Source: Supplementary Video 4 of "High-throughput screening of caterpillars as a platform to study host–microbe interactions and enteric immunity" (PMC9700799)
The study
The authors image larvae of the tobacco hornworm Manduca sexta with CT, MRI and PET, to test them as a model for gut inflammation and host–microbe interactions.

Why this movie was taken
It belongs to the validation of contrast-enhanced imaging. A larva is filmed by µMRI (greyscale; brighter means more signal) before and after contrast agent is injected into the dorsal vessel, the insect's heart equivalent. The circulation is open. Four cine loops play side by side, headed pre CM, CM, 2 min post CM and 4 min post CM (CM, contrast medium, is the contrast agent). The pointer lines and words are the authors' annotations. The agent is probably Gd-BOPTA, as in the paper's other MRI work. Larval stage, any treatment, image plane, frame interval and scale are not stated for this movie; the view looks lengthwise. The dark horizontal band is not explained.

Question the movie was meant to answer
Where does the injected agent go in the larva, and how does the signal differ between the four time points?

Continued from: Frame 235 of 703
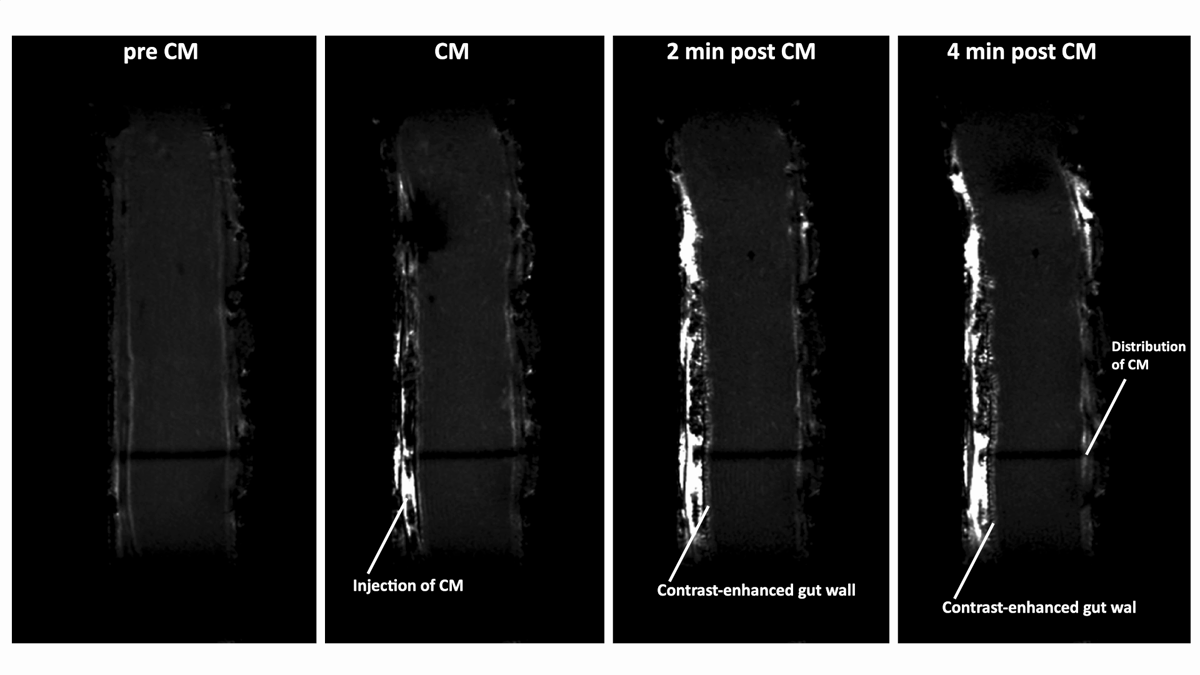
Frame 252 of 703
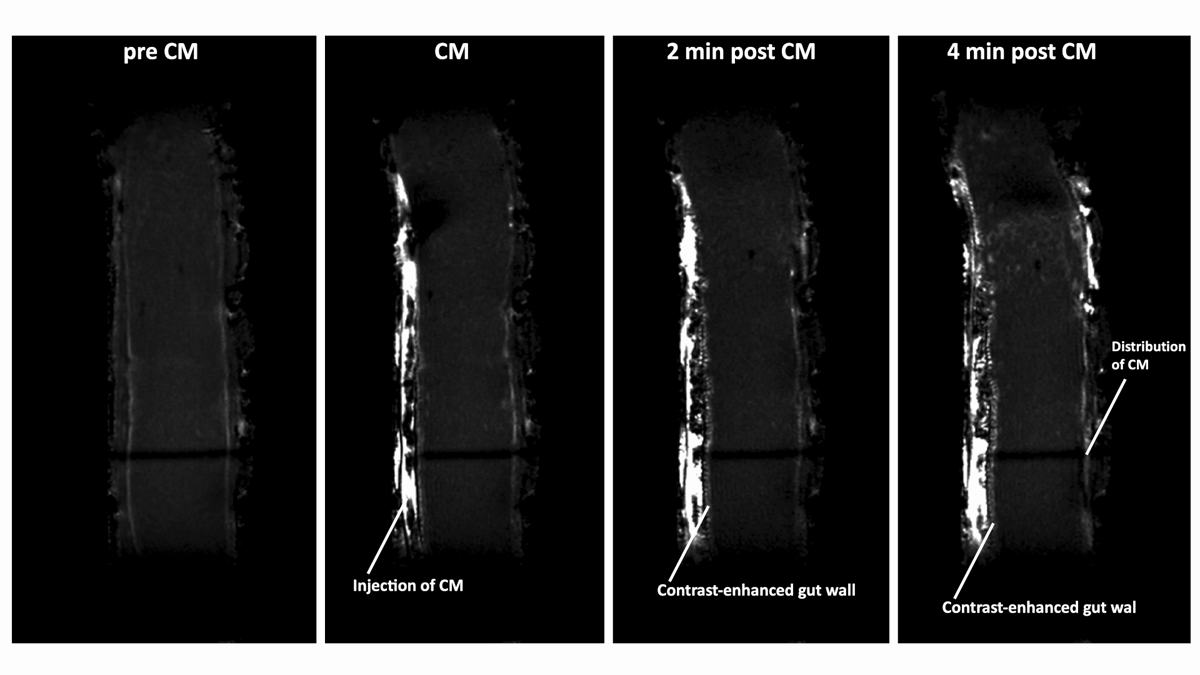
The hemolymph fills the injected flank in two phases, a rapid recovery and then a slower build-up, in what is almost certainly a replay of the earlier pass. In the CM loop, streaks brighten on both sides of the signal void within one or two images, while the void retreats from the flank to a rounded spot at the gut edge. Filling that sudden and widespread probably includes tissue or a bubble shifting through the plane. The streaks then thicken over several steps, most strongly just tailward of the void, where they merge into a solid patch. That gradual gain is better evidence of continuing delivery, with agent perhaps slowed beside a partial obstruction that still lets some through.

At 4 min, the injected flank thins and breaks up near the bend just as mottling appears across the neighbouring gut and the opposite-flank line lengthens tailward. Their coincidence favours body movement over drainage alone, and the mottling is probably displaced gut wall or motion ghosting, not agent crossing into the lumen.

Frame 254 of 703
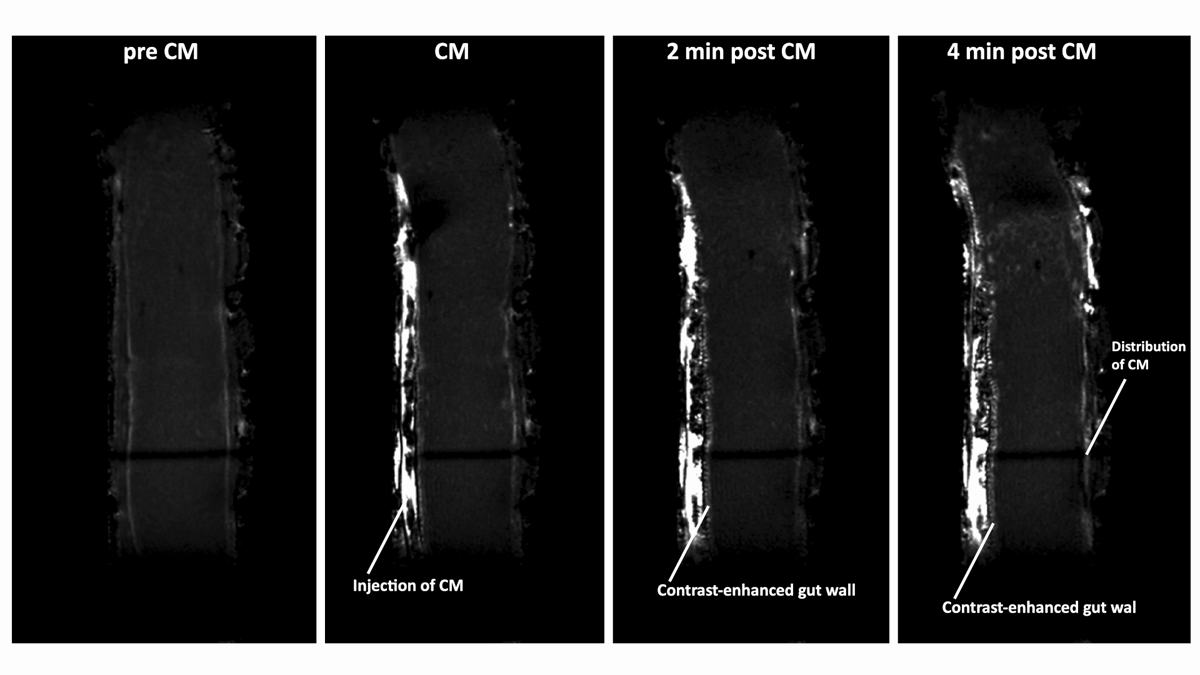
The hemolymph shows no visible redistribution of agent over this short interval. The injected flank stays filled on both sides of the rounded signal void in the CM loop, the 2 min flank keeps its beaded gut border, and the 4 min larva holds its bend with the opposite-flank line at the same extent. The movie is probably repeating the same MRI images, so this does not show that the dorsal vessel has paused or that the void is stuck.

For the same reason, the persistence of the mottling across the gut near the bend does not help separate displaced gut wall from motion ghosting. The rest of the gut contents remain about as dim as before injection, so there is still no sign of agent crossing into the lumen.

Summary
A hornworm larva circulates hemolymph through an open system: the dorsal vessel pumps it, in insects usually headward (only headward in mosquito larvae [PMC5027632]), and it returns through the haemocoel, bathing the gut's basal face. Before injection, the gut contents are dim and the wall faint. In the CM loop, agent starts near the injection site on one flank, presumably dorsal (frames 24, 212). It travels with a signal void toward the probable head (frames 24–42) and fills nearly the whole flank (frames 49–81). In the paper's Video 3, a bright pulse in the labelled heart repeatedly travels the same way along the matching flank, which supports this reading.

At 2 min that flank stays bright and the adjoining gut wall looks beaded. At 4 min a bright line also marks the opposite flank near the probable head, lengthening tailward while the larva bends (frames 62–84).

The loops restart about every 62 frames (around 24, 87, 148 and 212), and the third pass holds still from about frame 199 to 211 without showing its last images. Frames 1, 62, 125 and 186 look almost identical, and everything after frame 254 also replays earlier images, so repeats are not independent evidence. Frame numbers are not elapsed time; only the headings give minutes.

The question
The movie answers the question partly. Agent spreads along the injected flank during injection (frames 24–81), borders the gut wall on that side late in that loop and at 2 min, and reaches the opposite flank strongly by 4 min, mainly near the probable head (frame 1, with extension in frames 62–84). At 2 min the opposite flank shows only intermittent spots for most of the loop, then a short bright streak near the probable head at its end (frames 19–23, 79–86). The pre-CM loop shows none of this enhancement.

The lumen shows no signal spreading inward from the wall. Late in the 4 min loop it brightens by roughly a third (frames 62–84), but evenly, while the larva bends, and only to just above the pre-injection level. So there is no good evidence that agent crosses the gut wall within about 4 minutes. A dark patch across the gut at the bend remains unexplained.

The return route is uncertain because bending shifts tissue through the plane. One larva, no stated scale, saturated flank signal and uncalibrated brightness prevent quantification.

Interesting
1. The signal void travels headward as rounded lobes that close on each other and leave one smaller void, which slows, lingers at the gut edge and fades late (frames 24–84; lobes clearest at 212–227). They may be injected air bubbles that partly obstruct the stream, though concentrated gadolinium is possible. My confidence is moderate. Degassed agent, a deliberate air injection and a dilution series would separate these.

2. Opposite-flank signal extends in patches while the larva bends (frames 62–84), so body movement may help move hemolymph between haemocoel spaces; in a beetle, abdominal movements do create pressure differences within the haemocoel [PMC6465363]. My confidence is low, because the injected flank loses signal abruptly during the bend (around frame 49) and mottling crosses the gut (frame 254), both suggesting through-plane motion. Three-dimensional imaging of anaesthetised and moving larvae would test this, with heartbeat recorded because anaesthesia may alter it.

3. The gut border is smooth before injection, only faintly beaded early in the CM loop, beaded along much of its length late in that loop (frames 77–85), and clearly beaded at 2 and 4 min. Agent may seep slowly among epithelial folds or attached tissue. I am fairly confident of the pattern, less so of the cause. Regional time–intensity curves, matched histology and larvae with a damaged gut epithelium would test whether this reflects delivery, wall structure or permeability.

